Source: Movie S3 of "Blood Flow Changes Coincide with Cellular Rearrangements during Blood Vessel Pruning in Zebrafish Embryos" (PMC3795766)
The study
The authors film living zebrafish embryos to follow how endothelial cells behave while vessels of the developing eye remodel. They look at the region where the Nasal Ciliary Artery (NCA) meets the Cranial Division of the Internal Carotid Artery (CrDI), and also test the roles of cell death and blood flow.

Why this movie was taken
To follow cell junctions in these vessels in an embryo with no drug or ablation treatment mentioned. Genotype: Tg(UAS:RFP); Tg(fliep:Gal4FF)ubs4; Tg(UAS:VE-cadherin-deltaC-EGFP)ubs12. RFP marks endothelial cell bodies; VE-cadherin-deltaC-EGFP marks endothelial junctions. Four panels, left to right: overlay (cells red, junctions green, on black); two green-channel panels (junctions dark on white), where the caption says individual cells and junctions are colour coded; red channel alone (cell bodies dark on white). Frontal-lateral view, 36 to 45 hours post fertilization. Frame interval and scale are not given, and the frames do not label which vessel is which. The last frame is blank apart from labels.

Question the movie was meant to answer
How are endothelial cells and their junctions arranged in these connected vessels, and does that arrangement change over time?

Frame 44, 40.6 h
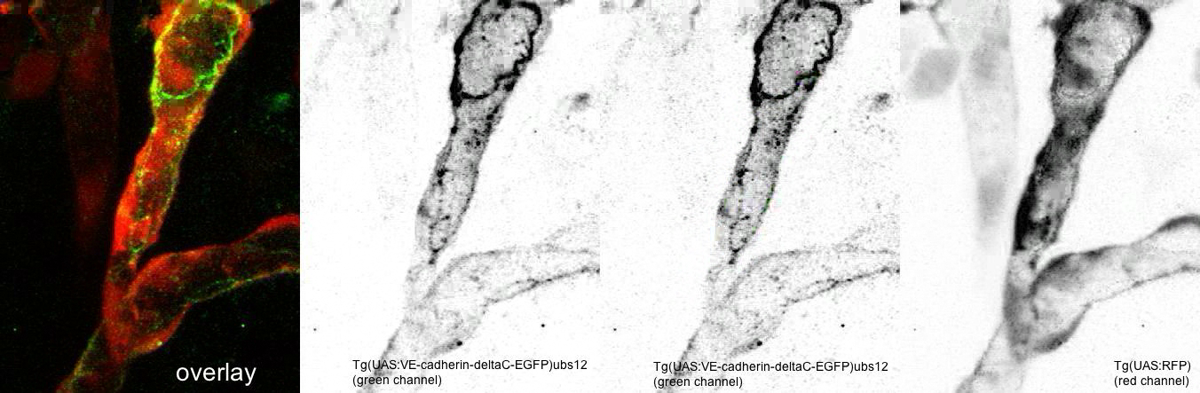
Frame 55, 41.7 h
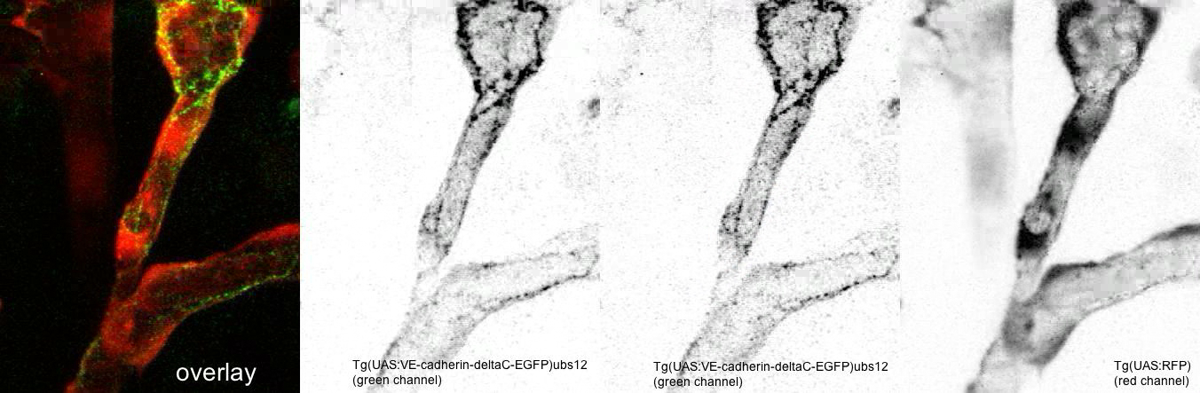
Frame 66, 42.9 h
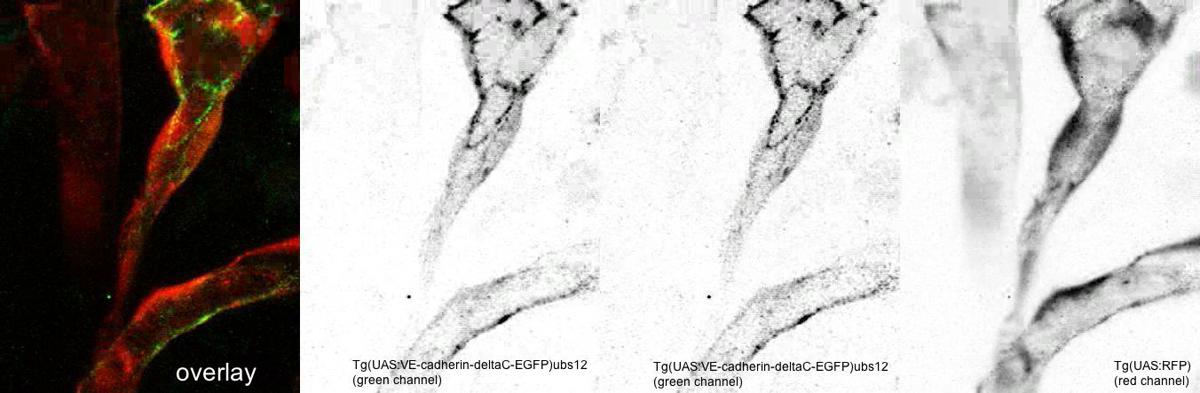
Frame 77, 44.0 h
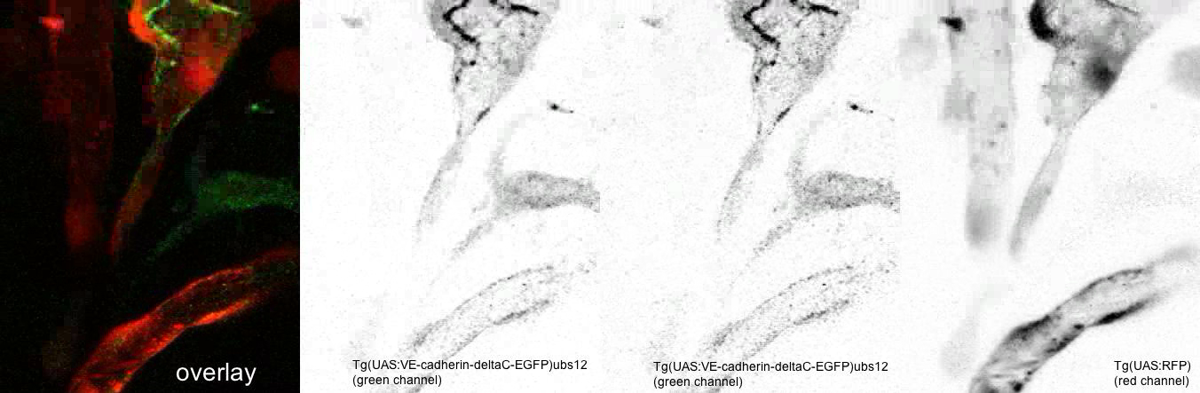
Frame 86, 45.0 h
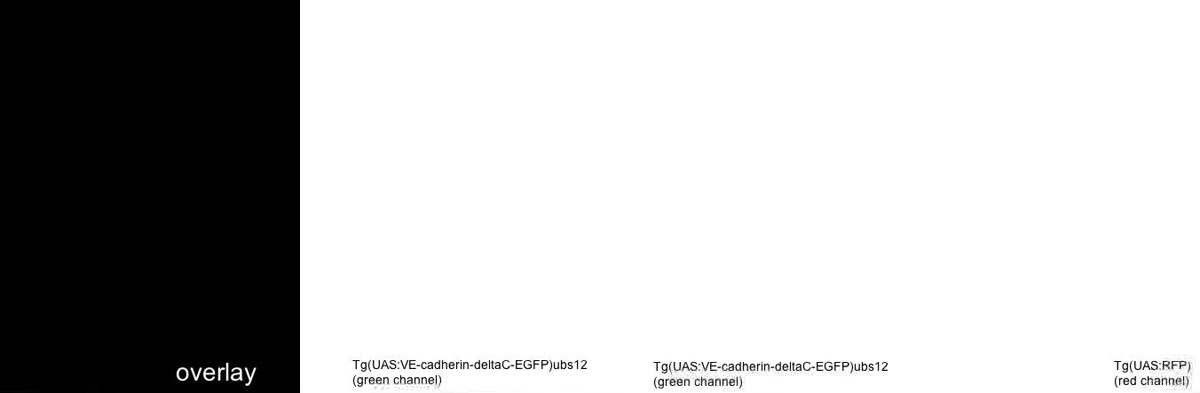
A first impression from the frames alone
The stub appears to contain two overlapping cells after it has detached. Seen: at 43.6 h, after the gap to the trunk has opened, a patchy VE-cadherin line runs down most of the stub between two RFP-dense strips. The authors' 41.9 h colour coding had one cell alone at the foot. Inference: the order two cells, one cell, single contact, retraction may be incomplete. The partner may slide back along the last cell once the foot is free, or the final release may happen in a largely two-cell cord. The coding at 41.9 h also shows a long shared loop and a shorter lone stretch than at 41.0 h, so the overlap does not simply shrink. Doubt: the line may be a fold, or an autocellular seam of one cell wrapped on itself.

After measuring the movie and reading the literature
Junction line in freed stub; cell number unsettled
In one zebrafish embryo, the free stub of a pruned eye vessel briefly shows a single patchy cell-junction line that stops short of its tip; this could fit the two-cell stub the authors already drew, but the movie cannot show whether one or two cells are present.

The slim segment is the dorsal CrDI, pruned where it meets the NCA. Its RFP bridge to the trunk falls from 24 grey levels at frame 66 to about zero by 71, so the stub is free in the window the first reader chose.

The claim that two cells overlap in the free stub needs a closed loop of junction, or two separately labelled cells. The first test came out against it. The attached segment shows two or more junction lines in 64 of 88 windows; the stub shows two in 11 of 24 at frames 70-72, but only 4 of 40 at 73-77 and none of 8 at frame 73, where the line is brightest. The test is not decisive, because the stub is narrower and dimmer by then and two lines can merge in projection. The second test cannot be run on this movie, and the z-stack is not available.

What is seen, in one stub of one embryo, is a single beaded line, clearest at 73-74 and nearly gone by 76-77, with a fainter version at 70 and 72. It is not a display jump: both channels rise by about half in the stub between 72 and 73 while the rest barely changes. The 'two RFP strips' hold only in the upper half, and even there the line lies on the flank of one strip at 73.

The line ends 21-26 px before the tip, close to the 19 px that the authors' coding left for the last cell alone at frame 60. Nothing shows the partner sliding back. The coded overlap does not lengthen either (175 to 165 rows between frames 48 and 60).

I put the old two-cell junction, bunched in a narrowing stub, at about 50%, a seam in one wrapped cell at about 22%, and compression of a contracting stub at about 22%. Contraction and sliding are untested causes. Of four other movies opened, none has a junction marker. Two-colour S2 shows both labels in its free stub, weakly; S4 fragments instead; S1 and S5 cannot resolve cells.

The source paper has already drawn the two-cell free stub with a lone-cell tip (Figure 2D), so its sequence does not omit it. Figures 1 and 3 add nothing on the stub. Lenard et al. 2015 (PMC4401649) give the general junction logic. What remains is one two-frame brightening in one embryo, of minor interest. Hour values are approximate because of held stills.

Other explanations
1. Autocellular seam of one cell wrapped on itself (about 22%). For: a single line in the lower half before release and along most of the stub at 73-77, lying on or beside one RFP mass; such seams are reported in pruning vessels (PMC4401649). Against: two lines persist in the upper half at 70-72, and the site was coded as a two-cell junction.
2. Fold, compression or bunched puncta in a contracting stub (about 22%). For: both channels rise by about 1.45x and 1.54x in the stub only, for two frames, and the line is beaded. Against: a weaker line over flanks precedes it at 70 and 72.
3. Partner slides back toward the tip after release (about 4%). For: the lone stretch was coded shorter before release (28 to 19 rows); magenta lies further along a fixed axis at 233-235 than at 148 in Movie S2. Against: the line stops 21-26 px short of the tip and no advance is seen; in S2 tissue moves and the green cell is fragmenting.
4. Display or splice artefact (under 2%): other regions do not change and window frames are distinct.

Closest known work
Nearest: PMC3795766 (source; opened, checks, Figure 2 in 21): same embryo, already draws a two-cell free stub with a lone-cell tip. Left as new: only the two-frame brightening of a single line, seen once.
PMC4401649 (opened, passages): SIV pruning, same VE-cadherin reporter; two-cell collapsed cords show two parallel lines, then one bridging cell releases last; some tubes form by self-fusion. No junction line in a free stub in the passages read.
PMC4401640 (opened, passages): regression as anastomosis in reverse, with retraction and resolution.
PMC8318303 (opened, passages): junction and F-actin remodelling through multicellular, unicellular and retraction stages in caudal vein.
PMC6031709 (opened, passages): endothelial death and microglial clearance in brain pruning.
PMC6119192 (abstract opening only): oscillating junction-based lamellipodia.

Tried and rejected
Two-line (loop) test with the attached vessel as positive control: came out against a resolvable loop at 73-77 and is reported as such; not decisive because the stub is narrower and dimmer.
Threshold segmentation leaked into neighbours; not used.
Shuffled-null seam score was positive nearly everywhere; not used.
Two-ridge row count missed ridges visible; reported but weak.
Green at x about 160 in frames 74-77 belongs to a separate stellate cell; excluded by eye.
A global gain jump at 73 was rejected.
Movie S2 readings use a fixed axis on moving tissue; weak.
Movie S4 does not give a clean comparison: the dorsal segment thins to a thread and breaks into fragments, and a marked nucleus stays by the NCA, so it does not show a free stub with two nuclei. This speaks against generality. Movie S5 shows flow only and cannot resolve cells.

